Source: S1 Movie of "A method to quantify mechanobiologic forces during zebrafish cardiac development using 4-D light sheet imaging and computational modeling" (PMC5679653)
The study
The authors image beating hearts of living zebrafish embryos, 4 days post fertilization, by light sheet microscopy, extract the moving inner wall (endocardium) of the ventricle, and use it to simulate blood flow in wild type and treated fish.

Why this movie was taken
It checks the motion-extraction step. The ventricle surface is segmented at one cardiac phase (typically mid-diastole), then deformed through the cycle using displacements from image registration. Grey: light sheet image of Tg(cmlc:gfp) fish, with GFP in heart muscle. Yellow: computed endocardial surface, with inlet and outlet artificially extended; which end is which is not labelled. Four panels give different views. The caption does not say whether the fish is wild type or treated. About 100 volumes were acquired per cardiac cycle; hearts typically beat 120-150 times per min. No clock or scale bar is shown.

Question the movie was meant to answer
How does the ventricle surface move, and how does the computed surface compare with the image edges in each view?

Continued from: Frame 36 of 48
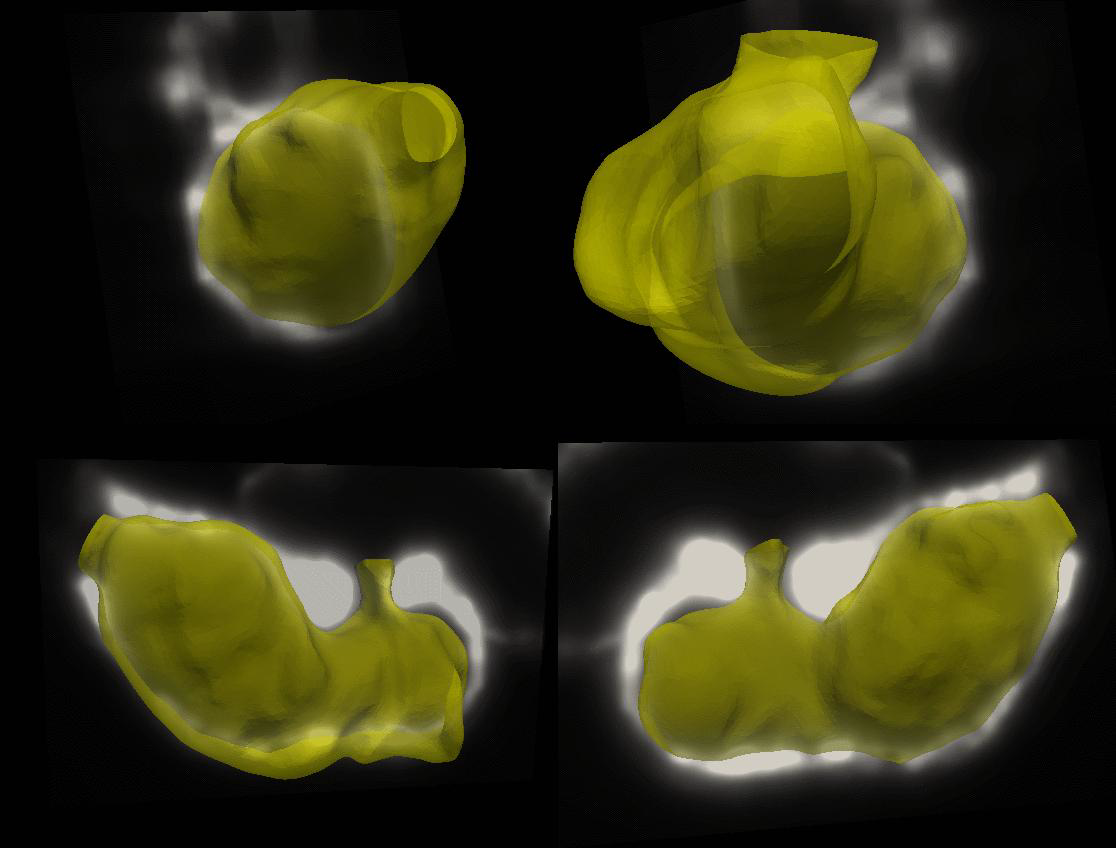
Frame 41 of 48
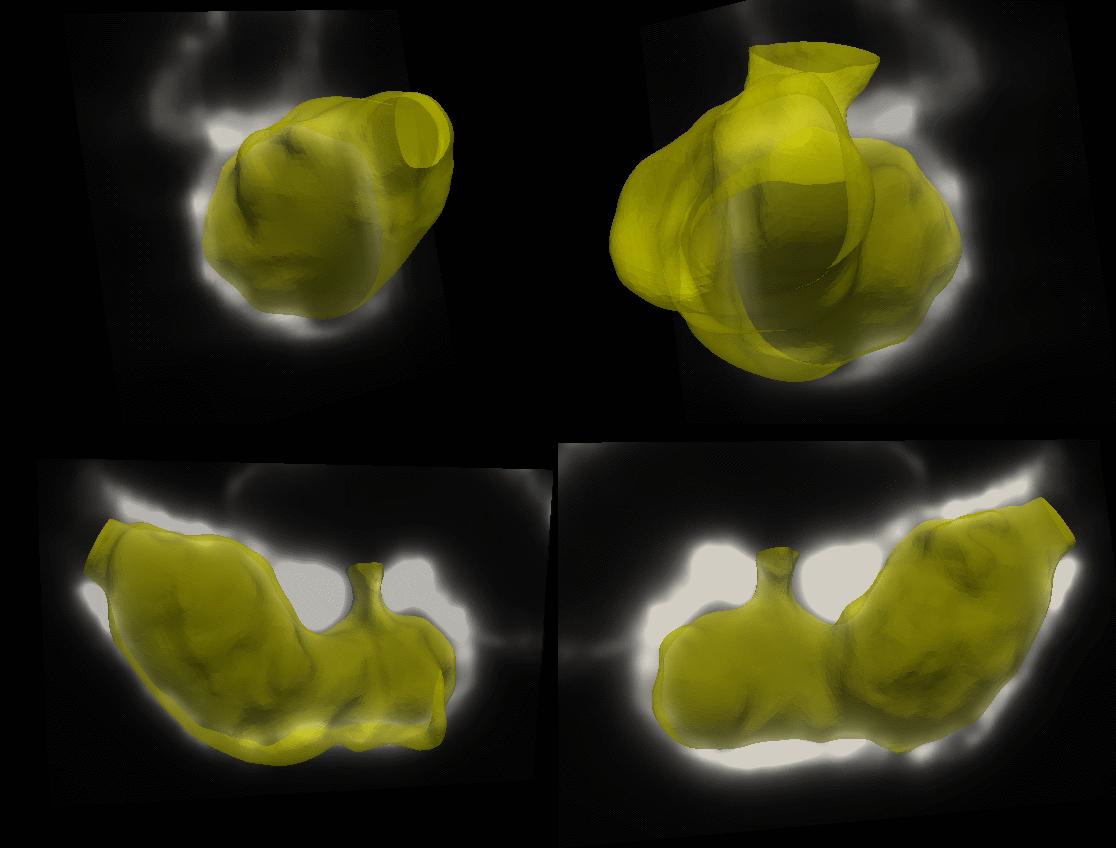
The ventricle is now clearly in systole: its cardiomyocytes shorten, and the lumen shrinks steadily in all four views, its outline losing about 15-20%. This is a much faster loss than in the opening frames, which fits the main part of ejection. The rounded end beside the inlet moves inward, reversing its last outward creep, and its outer myocardial edge moves with it. The side lobe in the upper right view retracts even further.

The myocardium flanking the inlet and along the floor grows thicker and more continuous, as expected when near-incompressible muscle shortens, although tissue moving into the plane could add to this. The inlet shifts toward the outlet and begins to descend, while the outlet moves little and stops visibly widening. Meanwhile the presumed atrium expands: its crumpled, bright wall opens into long, thin arcs, which fits refilling behind a probably closed inlet valve, itself unseen.

The computed surface follows both walls, and the gap beneath the arched muscle narrows but persists beside the neck, so tracking lag there remains possible.

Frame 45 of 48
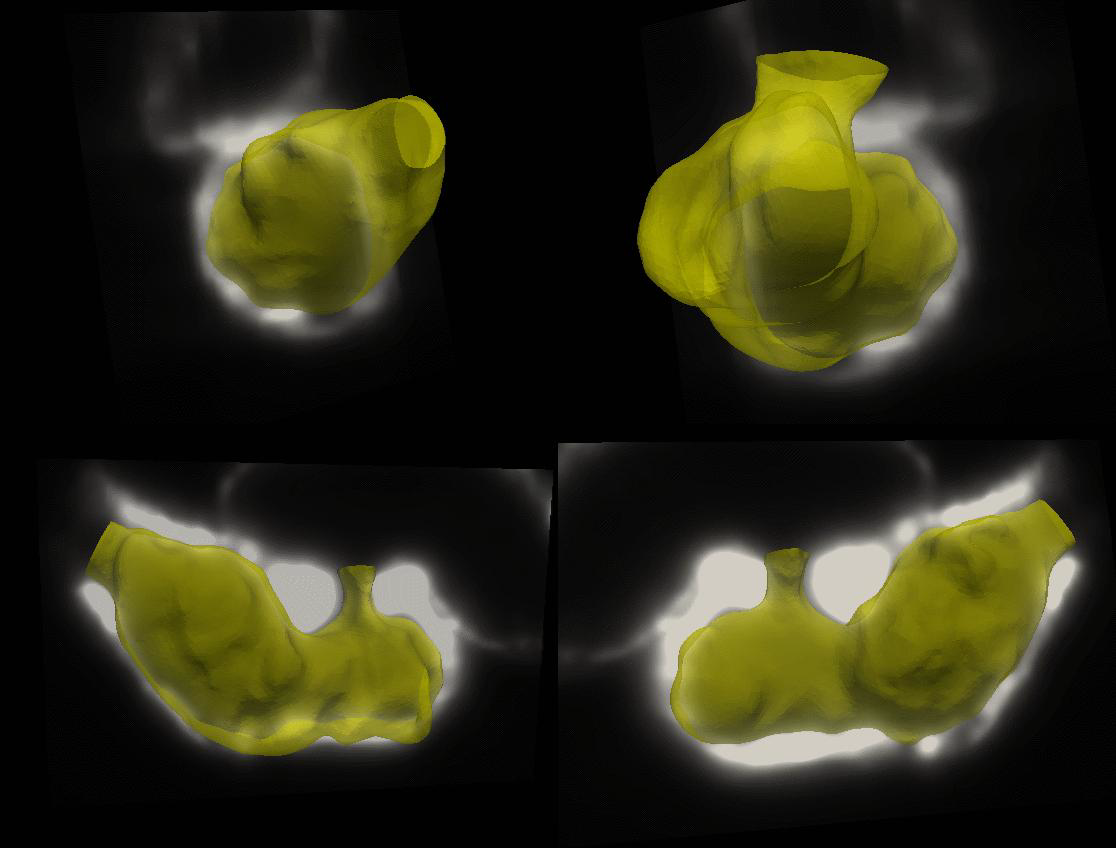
The ventricle continues to eject, with contraction now spread along its whole length at a steady pace. The rounded end moves toward the outlet, as does the inlet with its flanking muscle, though the inlet descends only slightly. The outlet-side roof sinks, its outer curvature draws inward and the floor lining rises. The outlet itself hardly shifts, so the chamber seems to shorten toward a tethered end.

In the upper views, the muscle rim broadens and the lining pulls away from it. Dimples on the outlet side deepen, as expected if shortening cardiomyocytes thicken the wall and crowd trabeculae into the lumen. The presumed atrium widens slightly, and its thin wall now runs clearly into the muscle beside the inlet. This fits refilling, helped perhaps by the inlet base being pulled along.

The gap beneath the arched muscle nearly closes, which favours temporary tracking lag, although a thin dark strip remains beside the neck. The surface otherwise follows the inner edge well, but its angular lower edge at the rounded end persists.

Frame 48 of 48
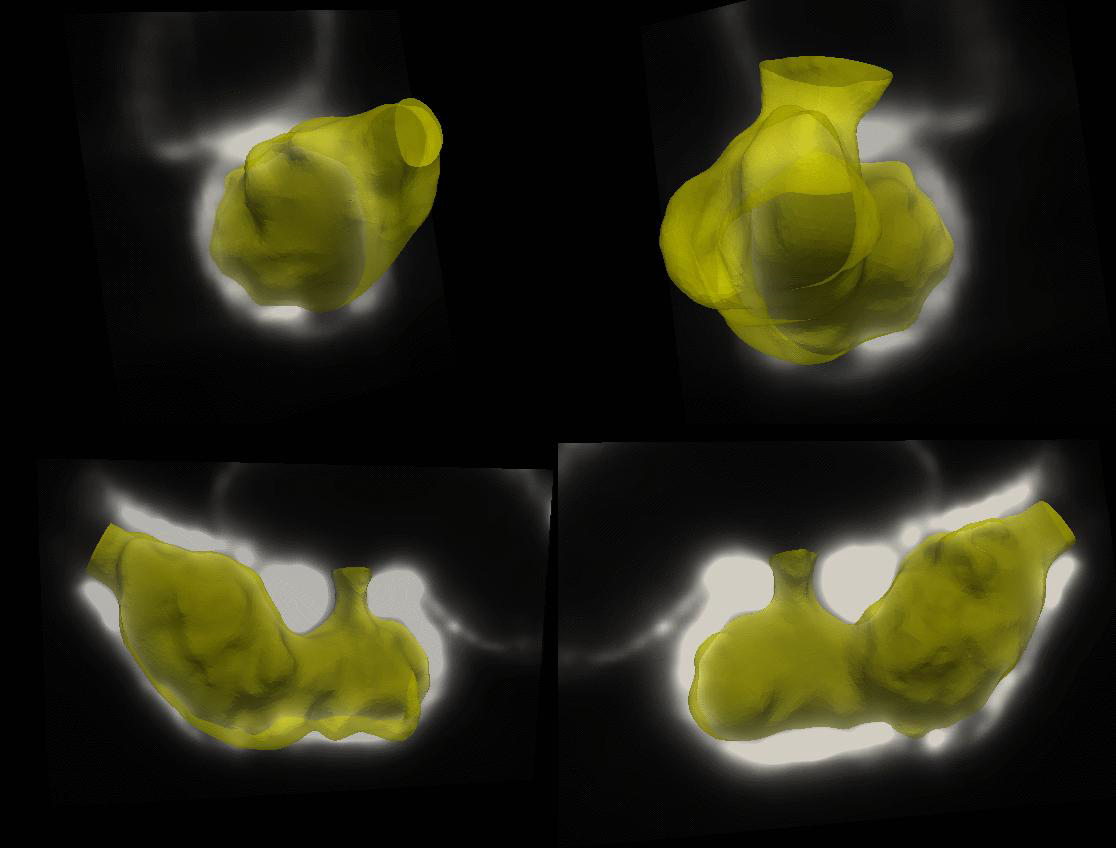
The ventricle is still ejecting as the movie ends, with no pause or rebound to mark the end of systole. The rounded end shortens most, at a steady pace, and its outer myocardial edge moves with the lining toward the outlet, so the cardiomyocytes are carrying the wall inward. The side lobe in the upper right view retracts furthest, while the opposite lobe hardly moves. The inlet and its flanking muscle are drawn the same way, and the inlet descends slightly. The outlet barely shifts, which again suggests tethering, though its neck narrows a little.

The presumed atrial wall becomes a smooth, thin arc joining the compact muscle beside the inlet, consistent with a stretched, refilling atrium.

The computed surface follows this motion well and the gap beside the inlet is now largely gone, supporting temporary lag; the angular lower edge persists. Only one filling was seen, and this frame resembles a slightly fuller version of frame 1, moving in the same direction. The movie therefore probably covers almost one full beat that began late in ejection.

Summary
The ventricle pumps by shortening GFP-positive cardiomyocytes around an endocardium-lined lumen, while the presumed atrium works in antiphase. Frame 48 leads almost directly into frame 1, so the movie probably shows nearly one beat that begins late in ejection, when the lumen outline has already completed about 75-90% of its shrinkage. At 120-150 beats per min, the 48 frames would span roughly 0.4-0.5 s.

From frame 1 to about 17, the lumen shrinks slowly to its minimum; the outlet narrows to about half its width, the inlet broadens and, mostly after frame 7, descends. At frames 18-19 the rounded end beside the inlet begins to spread while the outlet-side half is still narrow and creased. The presumed atrium then crumples, and the outlet-side half domes outward by frames 24-26. The chamber is fullest around frames 31-33, so filling takes only about 15 frames and emptying about twice as long. The outlet starts widening around frames 25-27, during filling, and by frame 36 it is wide and the inlet narrow as contraction starts. Most of the shrinkage comes between frames 34 and 48, as the ventricle shortens toward an outlet that hardly shifts and the atrial wall stretches into thin arcs. Valves and blood flow are never visible.

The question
The movie answers both parts partly. The ventricle surface moves unevenly: the rounded end and inlet travel most, the outlet-side half creases and domes, and the outlet keeps its position but changes width about twofold (frames 1, 19, 26, 36, 48). In the lower views the surface follows the inner myocardial edge well, especially along the inner curvature. It fits less well at the rounded end, with a sharp corner at frame 19 and a faceted edge at frame 26, and leaves a gap beside the inlet at frame 36 that has largely closed by frame 48. Upper views show matching motion but judge the fit poorly, because the surface extends beyond the image slice. GFP marks muscle, not endocardium, and the movie gives no error measure.

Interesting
1. The two necks change width largely in opposition: the inlet is broad and the outlet slim at frames 17-25, then reversed at frames 36-45. The gap between GFP-positive flanks shows the outlet change too, so it is not only an artefact of the extension. The outlet starts widening before ejection, so stretch by the filling chamber, pressure and valve action could all contribute. Confidence is high for the widths, moderate for what they say about inlet and outlet. Labelled valve endocardium and tracked red blood cells would test it.

2. The rounded end expands by frames 18-22, before the outlet-side half at frames 22-26, and both coincide with atrial crumpling. In zebrafish larvae atrial contraction is the main determinant of ventricular filling (PMC8771564). Filling may spread from the inlet, or regions may relax at different times. Confidence is moderate for the order, low for the cause. Calcium imaging with regional volumes and flow would separate these.

3. The inlet descends toward the ventricle while the outlet barely moves, but most of the descent comes at frames 7-19, after most of the ventricle's shrinkage and after the presumed atrium has regained most of its width. It is therefore unlikely to be the main cause of atrial refilling, as atrioventricular-plane motion might suggest by analogy with mammals. Late ventricular narrowing, or the full atrium pushing down as it starts to contract, could move it instead. Confidence is low. Atrial volume and venous inflow, measured while contraction of one chamber is selectively blocked, would test it.

